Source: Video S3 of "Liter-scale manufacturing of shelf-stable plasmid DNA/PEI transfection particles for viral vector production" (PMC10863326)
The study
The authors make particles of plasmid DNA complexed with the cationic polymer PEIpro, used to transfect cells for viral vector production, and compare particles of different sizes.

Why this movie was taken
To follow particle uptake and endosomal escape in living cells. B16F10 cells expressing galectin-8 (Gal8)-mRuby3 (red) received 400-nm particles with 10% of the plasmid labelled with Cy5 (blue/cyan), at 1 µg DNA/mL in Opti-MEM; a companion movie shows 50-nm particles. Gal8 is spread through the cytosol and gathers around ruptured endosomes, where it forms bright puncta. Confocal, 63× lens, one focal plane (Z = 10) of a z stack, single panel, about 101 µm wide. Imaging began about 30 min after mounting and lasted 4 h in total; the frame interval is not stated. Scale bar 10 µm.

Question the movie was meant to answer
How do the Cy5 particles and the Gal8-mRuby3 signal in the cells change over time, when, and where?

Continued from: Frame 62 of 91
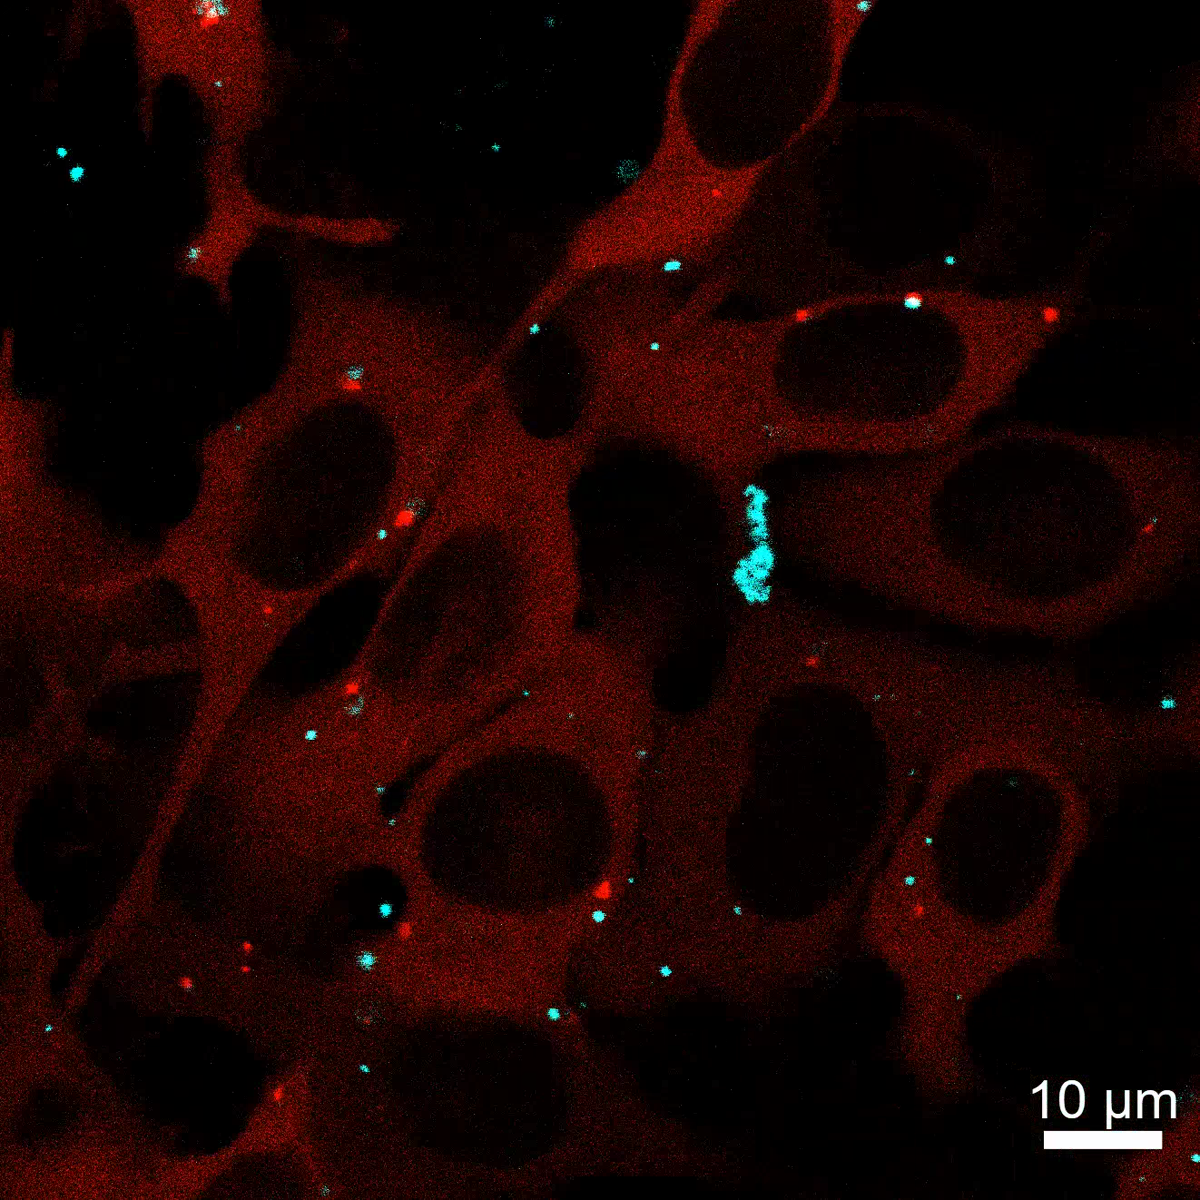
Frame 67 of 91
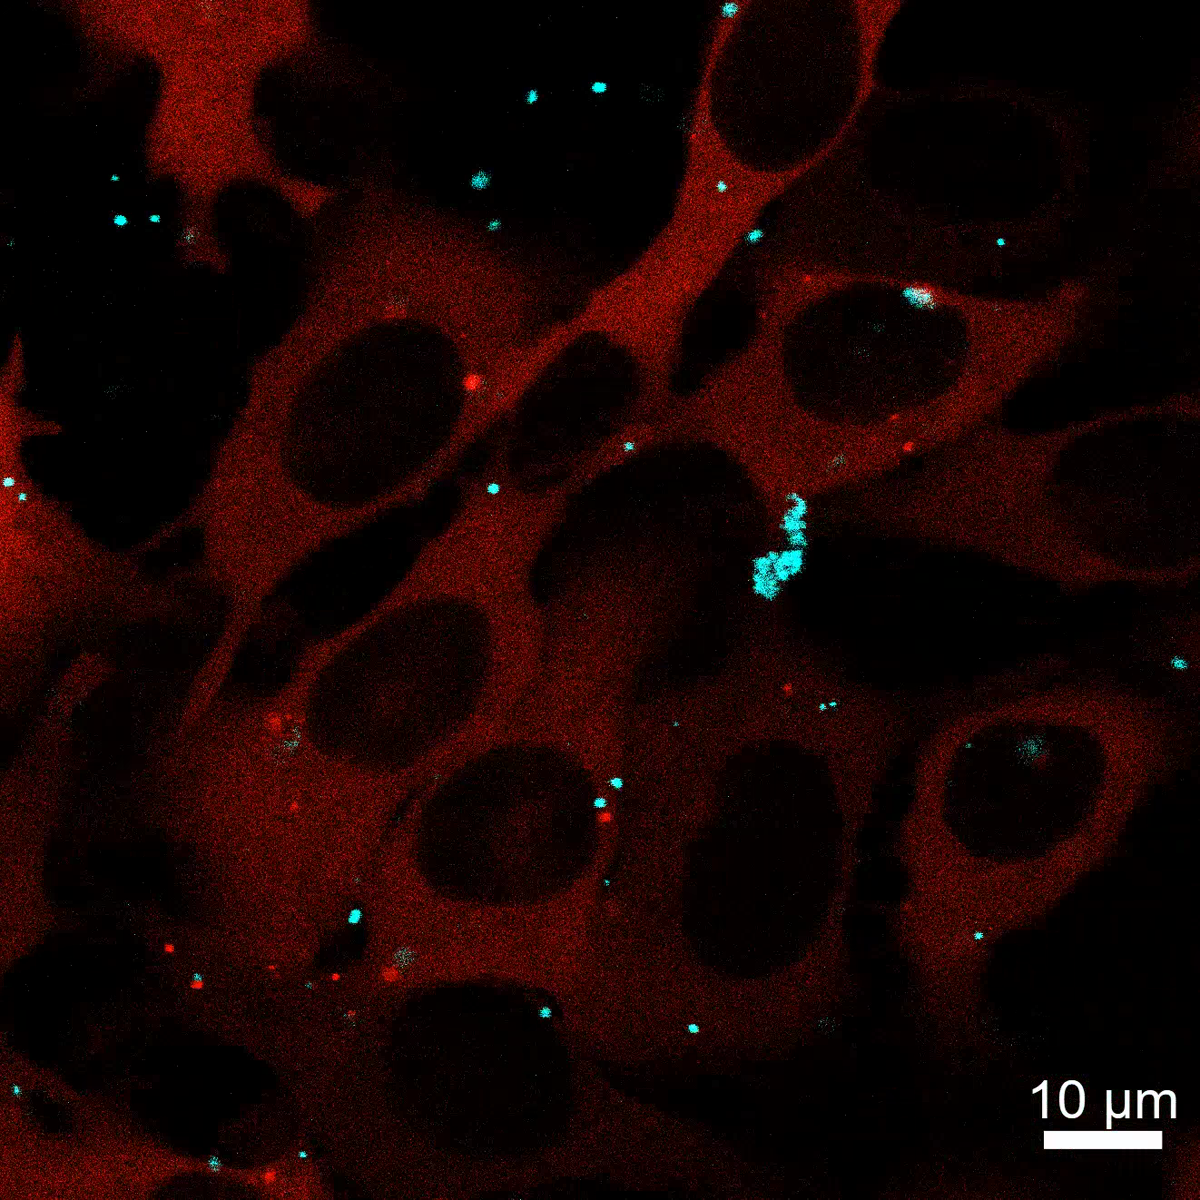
Torn endosomes are mostly keeping their cargo in this plane rather than visibly emptying. In the migrating left cell, one particle turned compact again in frames 64–65, touching Gal8, and switched sides before leaving view by frame 67. This weakens my loosening reading: its grainy look was probably defocus. Its companion stays broad and dims along with Gal8, so cargo loosening and depth drift remain possible there.

The lower cell carries its Gal8-positive cargo several micrometres along the nuclear rim; repeated overlap and separation by 1–2 µm suggest tethering or a shared compartment. A small Cy5 particle also touches one of the bottom-left cell's previously unaccompanied Gal8 foci.

In the lower-right cell, diffuse Cy5 appears within the nuclear outline by frame 65 and persists to frame 67. The projection explains it: a compact particle there, without Gal8 at first, gains a large Gal8 patch in frame 65, and its Cy5 roughly doubles in area within two frames. A large endosome has thus torn above or below the nucleus, and its cargo has begun to swell or loosen; this is not evidence of nuclear entry.

The left cell advances and its long tail shortens by roughly 25 µm. The large aggregate bends but remains Gal8-negative.

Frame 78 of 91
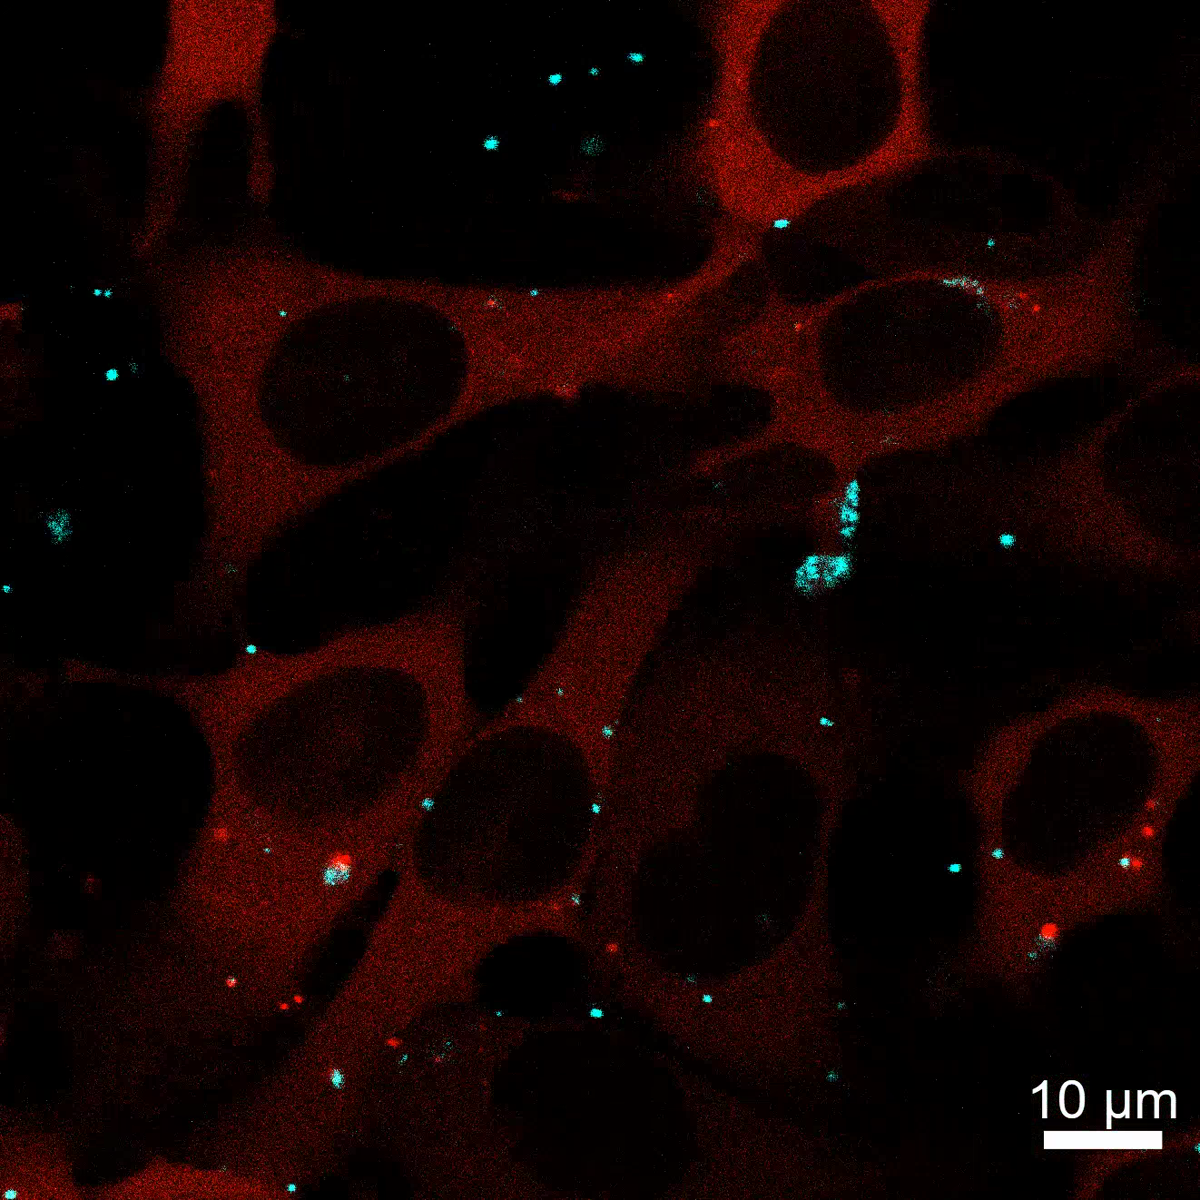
One particle can now be followed from outside the cytoplasm to rupture. In frame 67 it lies compact in the gap between the lower cell and the cell just above it, the one that had lain beside the long process. By frame 70 it is in that upper neighbour's cytoplasm below the nucleus, still compact and without lasting Gal8 through frame 74. Gal8 abuts it in frame 75, overlaps it in frame 76, and by frame 78 a large Gal8 patch caps broader, grainy Cy5. If frames are evenly spaced over 4 h, only about 15–20 min separate its last position in the gap from the tear.

The lower-right cell gains a row of Gal8 foci between its nucleus and outer margin by frame 76, then a strong focus on grainy Cy5 near its lower edge. These could be new tears or fragments of older damage. The blur over its nucleus fades from this plane by frame 74, but in the projection the ruptured cargo there stays a broad cloud, about twice its area before rupture, and steadily dims, as expected if it is loosening.

In the upper-right cell, compact Cy5 becomes a thin granular band along the nuclear rim, the edge of the clumped mass over that nucleus. The large aggregate thins into two parts, still Gal8-negative, as the bright neighbouring cell shortens its process.

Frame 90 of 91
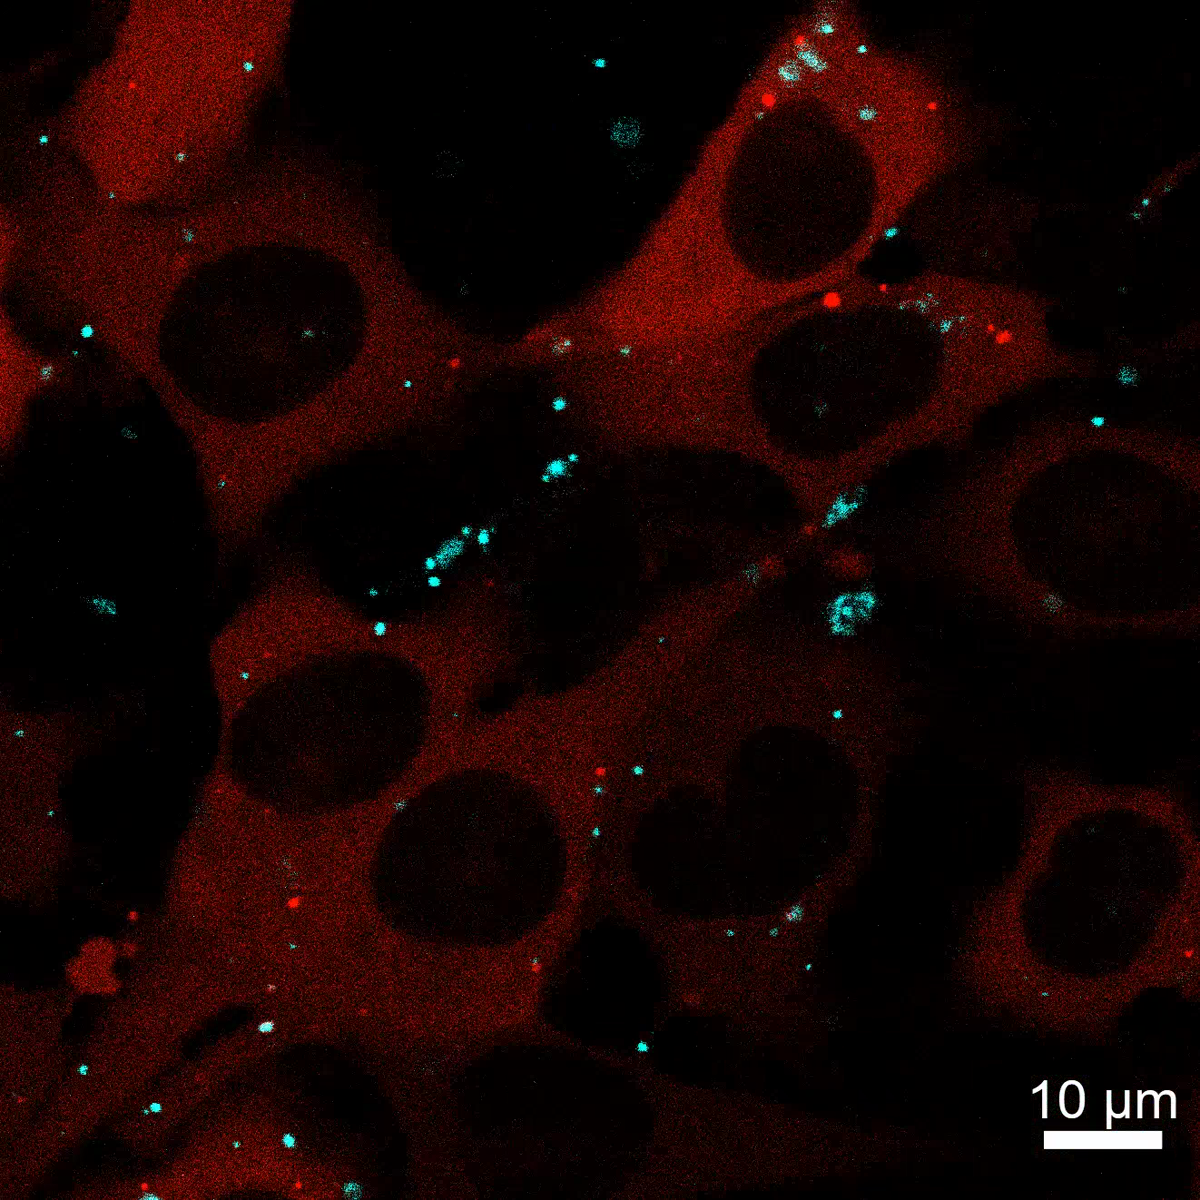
The late rupture beside the lower cell now shows cargo being lost from the particle. Its Gal8 cap separates from grainy Cy5 by frame 82; Cy5 then dims, leaving a small Gal8 focus and only faint Cy5 nearby by frame 90. The projection shows the same progressive dimming through depth: the cargo's peak falls by over a third from frame 79, while a Gal8-free particle over the next nucleus hardly changes. Drift out of this plane or bleaching therefore cannot explain it all; plasmid release or loosening is the likelier reading.

Damage is still spreading. At the left cell's contact with its bright neighbour, a particle without Gal8 in frame 80 probably gains an adjoining focus by frame 82. The bright neighbour migrates about 8 µm farther into the field, bringing in several grainy Cy5 patches among Gal8 foci. The upper-right cell's rim band fragments as strong foci appear nearby, and a Gal8 focus adjoins the upper part of the large aggregate from frame 82, so pieces at its edge may be entering and rupturing endosomes.

A Cy5 string enters view in frame 89 and is larger in frame 90, in a Gal8-poor region. It is absent at every projected depth in frame 88, so it probably settled from the medium within one interval. Faint Cy5 specks over nuclei do not establish entry.

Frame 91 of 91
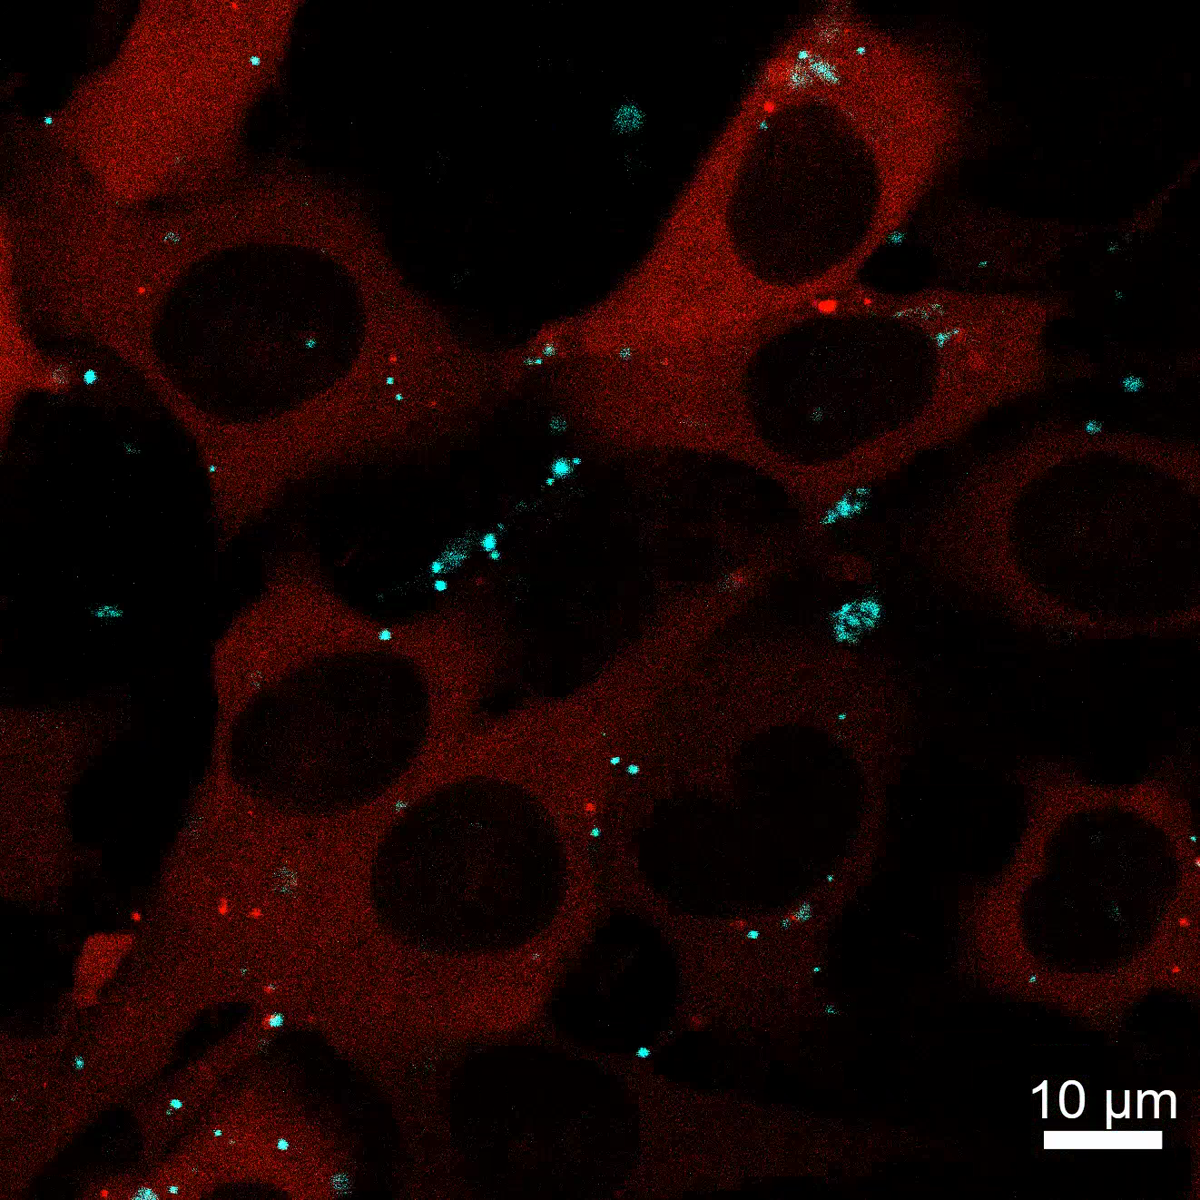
The cells end the movie with torn endosomes and intact-looking particles side by side. In the upper-right cell, the strong Gal8 focus persists at the nuclear rim, as does the fragmented Cy5 band, while foci toward its outer margin blur away within one frame, too fast to read as repair rather than depth drift. The lower-right cell again shows Gal8 foci at its outer margin, so clearance is a weaker explanation for their earlier loss.

The Cy5 string persists, now with faint signal bridging its clumps. It is therefore a real assembly, probably aggregated particles newly settled between or on cells. The bulk of the two-part large aggregate stays Gal8-negative.

Specks remain over two nuclei; out-of-plane particles probably account for those in the upper-right cell, where the clumped mass lies over the nucleus, and nothing here shows entry. Across the movie, rupture was asynchronous, often striking perinuclear particles, and most visible cargo stayed particulate, with a few ruptured particles losing Cy5. In lipid-nanoparticle work too, only a small fraction of RNA leaves galectin-marked endosomes (PMC12217163). Sparse freed plasmid would escape detection.

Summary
B16F10 cells take up PEI-DNA particles into endosomes. When a membrane tears, cytosolic Gal8 binds the exposed lumenal glycans and forms puncta. If the 91 frames span the 4 h evenly (about 2.7 min each, my assumption), times from imaging onset are approximate. The paper also shows these same cells, frame for frame, as a depth projection, which settles several questions one plane leaves open.

At first Gal8 was smooth and few particles were in focus. Large Cy5 aggregates settled onto the cells in frame 7 (16 min), out of this plane. The first tears came in frames 9–10 (21–24 min), two in the lower cell at different depths, and another there by frame 17 (43 min). By frame 37 (1.6 h) several cells had ruptured endosomes, and by frame 57 (2.5 h) foci also marked cargo that had long been Gal8-negative. Tears continued, for example in frames 65 (2.8 h) and 75 (3.3 h). Most visible cargo remained particulate, often within 1–2 µm of Gal8. Many particles still lacked Gal8 at the end. The cells kept migrating, carrying particles and pulling a large aggregate apart.

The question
Cy5 particles go from a few in frame 1 to many at cell margins, in cytoplasm and around nuclei by frames 37–91. Gal8 goes from dispersed to punctate, usually beside or on Cy5 and often near nuclei. This is real accumulation, not only drift into focus: counted through depth, Cy5 objects rise from about 18 to 170 and Gal8 puncta from about 2 to 60. Frames 9–10, 16–17, 30–32, 50–51 and 74–76 show Gal8 reaching particles that had lacked it.

The movie answers partly. Rupture begins early, is asynchronous and involves only some particles. Cargo loosening is best supported at two ruptured particles: one over the lower-right nucleus (frames 65–83), whose projected Cy5 area about doubles and then dims, and one late rupture (frames 75–91), which dims by over a third while a Gal8-free particle does not. Cy5 seen within nuclear outlines mostly matches out-of-plane particles, so nuclear entry is not shown. The unstated interval limits timing. In the companion movie taken to be 50-nm from file order, the same count over the last third finds 3–11 Gal8 puncta in the plane, against 16–26 here.

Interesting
1. Gal8 often sits beside its cargo, 1–2 µm away, and switches sides (frames 39–42, 64–65). Tears may be local, with cargo tethered to the remnant or sharing a swollen compartment. The proximity is fairly certain, the cause is not; sequential channel capture could contribute if particles move. Fast simultaneous 3D imaging with an endosomal membrane marker, or correlative electron microscopy, would test this.

2. Neighbouring particles in one cell can rupture separately (the left cell in frames 54, 58 and 60) or almost together (the lower cell in frames 9–10). One particle lay in a gap between cells in frame 67 and ruptured inside one of them by frame 75, about 20 min later. Time since entry or particle composition may set the delay; the timing is well supported, this explanation is a guess. Tracking Gal8 with Rab5, Rab7 and a pH sensor, with and without bafilomycin, would test it.

3. One large aggregate stays almost wholly Gal8-negative, while a cluster pulled from it by a departing cell gains Gal8 (frames 33–57), and the mass over that cell's nucleus breaks into clumps among Gal8 foci. Migration may break aggregates into pieces small enough to engulf. The origin of the cluster is well supported by the projection, this role less so. A membrane-impermeant Cy5 quencher would separate outside from inside, and blocking motility would test the role.

